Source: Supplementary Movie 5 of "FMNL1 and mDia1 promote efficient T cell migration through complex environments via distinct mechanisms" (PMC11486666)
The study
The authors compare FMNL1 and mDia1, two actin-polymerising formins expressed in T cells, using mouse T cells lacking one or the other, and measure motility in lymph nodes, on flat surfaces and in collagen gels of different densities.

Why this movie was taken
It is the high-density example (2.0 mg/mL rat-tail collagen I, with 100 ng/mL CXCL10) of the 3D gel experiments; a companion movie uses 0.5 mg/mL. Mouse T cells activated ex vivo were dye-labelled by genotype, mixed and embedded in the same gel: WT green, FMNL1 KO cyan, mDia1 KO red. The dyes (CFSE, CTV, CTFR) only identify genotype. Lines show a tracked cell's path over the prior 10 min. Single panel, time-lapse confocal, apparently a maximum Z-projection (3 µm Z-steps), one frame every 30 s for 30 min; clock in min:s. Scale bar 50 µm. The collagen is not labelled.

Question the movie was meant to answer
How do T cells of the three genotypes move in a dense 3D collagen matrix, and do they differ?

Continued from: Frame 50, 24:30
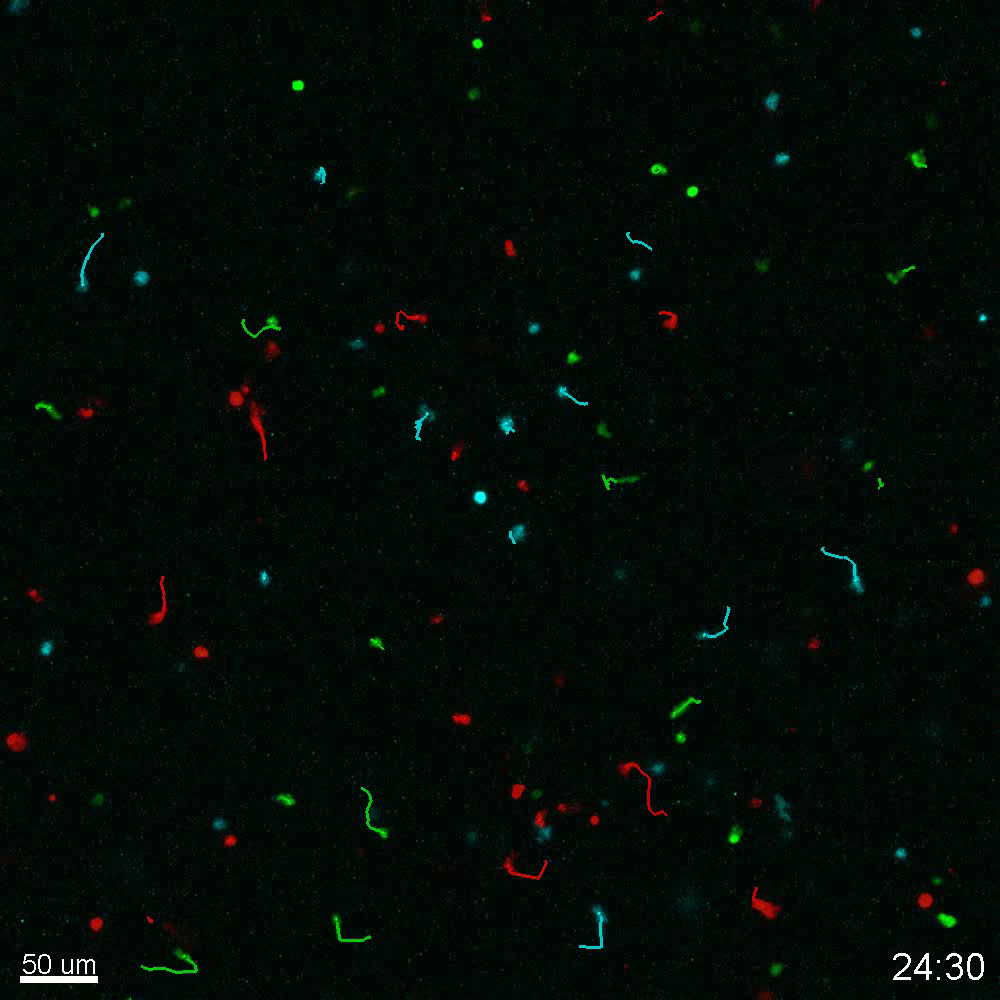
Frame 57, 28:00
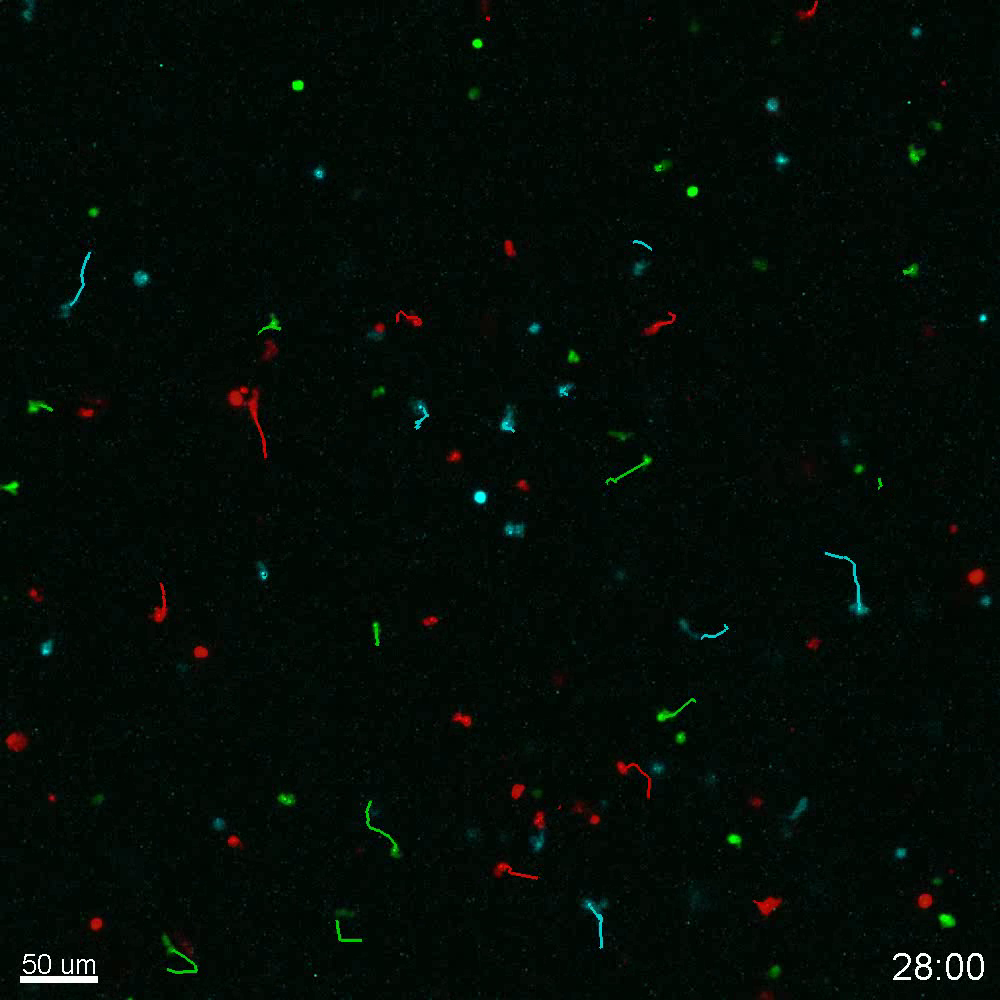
Runs are now often ending in broadened or compact fronts, as expected if cells meet fresh junctions or tight pores. One FMNL1 KO cell advances only about 7 µm before spreading into a T-shaped front; another splays its front after about 13 µm. Without FMNL1, persistence still varies widely: a third runs on for about 20 µm.

Several mDia1 KO runners pause: the one that had veered sideways draws into a knob, and another curls almost in place. Yet an mDia1 KO cell that was compact at 24:30 stretches from about 25:30 and moves about 14 µm in a new direction, so the ability to restart persists.

A stretched WT cell advances about 20 µm and becomes compact, consistent with its rear catching up; its straight path bridges a tracking gap. Another WT cell backs up about 12 µm. One FMNL1 KO cell elongates beyond its halted track while dimming, so track endings are not always stalls.

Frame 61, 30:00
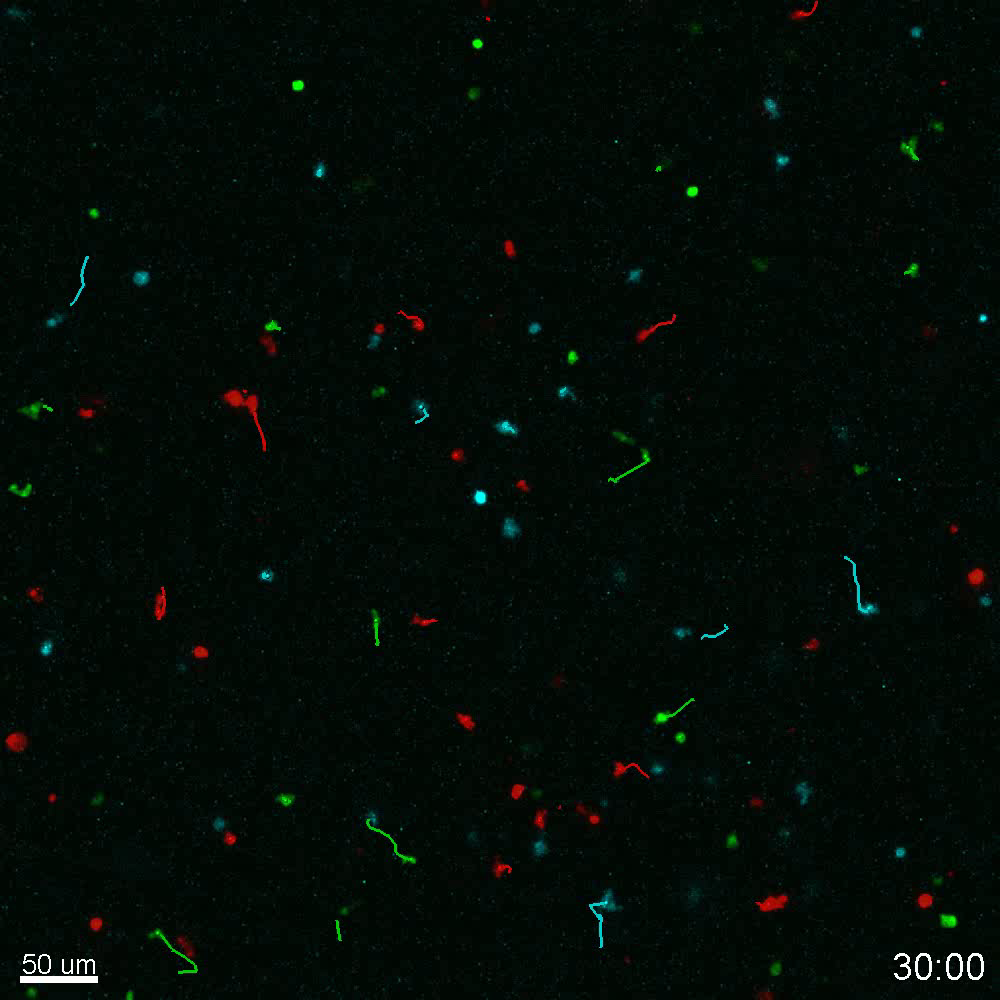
The fork-and-commit cycle resolves again: the FMNL1 KO cell with the T-shaped front lets one arm win, turning sharply and shifting about 10 µm as its mass gathers there. Splaying was therefore a decision point rather than a trap, and without FMNL1 a front can still be chosen. Another FMNL1 KO cell turns about 6 µm sideways, and the one beyond its halted track gathers its body there.

An mDia1 KO cell reverses about 6 µm, nearly retracing its path and restretching, probably through the gap it had opened. The restarted mDia1 KO cell adds about 7–8 µm, while the curled one stays put; its shortening track only reflects the 10-min window. Two WT cells advance about 9–13 µm.

By the end, all three genotypes contain runners, probing stallers and round, fixed cells; of the cells that could be followed nearly throughout, about half have stayed within 4 µm (10 of 25 WT, 17 of 32 FMNL1 KO, 19 of 34 mDia1 KO). Neither formin is indispensable for passage, but the spread within genotypes, depth loss and this single field leave any average difference to quantification across many cells.

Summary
Activated T cells cross the dense gel by a repeated cycle: they probe gaps, commit one front, then bring the body through. Actin polymerisation probably drives the front, while rear contraction moves the nucleus and cytoplasm, though neither is labelled. At 0:00 the cells already range from round to forked. By 3:30 some cells of every genotype are moving, the fastest leaving tracks at about 6–7 µm/min. By 7:30 movement is stop-and-go: one mDia1 KO leader stalls while another keeps running. From 11:00 to 14:00 stalled cells re-polarise, reverse or escape, and cells of all three genotypes make runs. At 17:30 one mDia1 KO cell extends a thin front while its body waits; its bulk moves forward by 21:00 and the cell runs on by 24:30. A waisted WT cell passes its mass into a new lobe after 23:00, and many runners turn sharply by 24:30. At 28:00 several fronts splay or compact, and by 30:00 a T-shaped FMNL1 KO front has resolved into one direction. Smooth, round cells of every genotype stay fixed throughout.

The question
The movie answers partly. It shows clearly that all three genotypes can cross dense collagen, using similar cycles of probing, running, stalling and turning (3:30 to 30:00). The longest 10-min paths are roughly 40–50 µm in each genotype. Neither formin is therefore indispensable, and each may cover for the other, or Arp2/3 may. It does not rank the genotypes. Displacements above 8 µm in 5 min occur in about 20% of WT, 22% of FMNL1 KO and 11% of mDia1 KO observations, but with cells as the unit this difference is within chance. A dye-swapped control movie from the same study at the same density (with DMSO) gives another order (about 13, 11 and 23%), so one field is a poor guide. In the companion 0.5 mg/mL movie such displacements are commoner in all three genotypes (about 38, 44 and 24%) and longer, consistent with density slowing them all, though this again compares single fields.

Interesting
1. A front can advance without its body (mDia1 KO, 17:30 to 21:00). One might suspect that mDia1 loss slows nuclear passage, but in other work FMNL1 is the formin that builds actin behind the T-cell nucleus, and its loss hinders passage through 3 µm but not 5 µm pores (PMC7308091). The cell shown keeps FMNL1 and does get through. This is one cell, so confidence in a genotype effect is low. Nuclear dye with actin and myosin reporters, comparing delays across genotypes, would test it.

2. Some cells reverse close to their own path (mDia1 KO, 11:00 and 30:00), and others turn nearly 90° (24:30). They may reuse opened channels or follow pore junctions. The turns are clear; the cause is a guess. Collagen reflectance imaging, or microchannels with set junctions, would test it.

3. About half the cells followed nearly throughout stay within 4 µm (10 of 25 WT, 17 of 32 FMNL1 KO, 19 of 34 mDia1 KO), many of them smooth and round, while some compact cells restart, including an FMNL1 KO cell that rounds up by 21:00 and re-extends from 22:00. There may be a lastingly arrested group, dying, trapped or unpolarised, which would lower average speed independently of how well runners move. The arrest is clear, its cause unknown. Viability dye, CXCR3 staining and the same cells in looser gel would separate these.

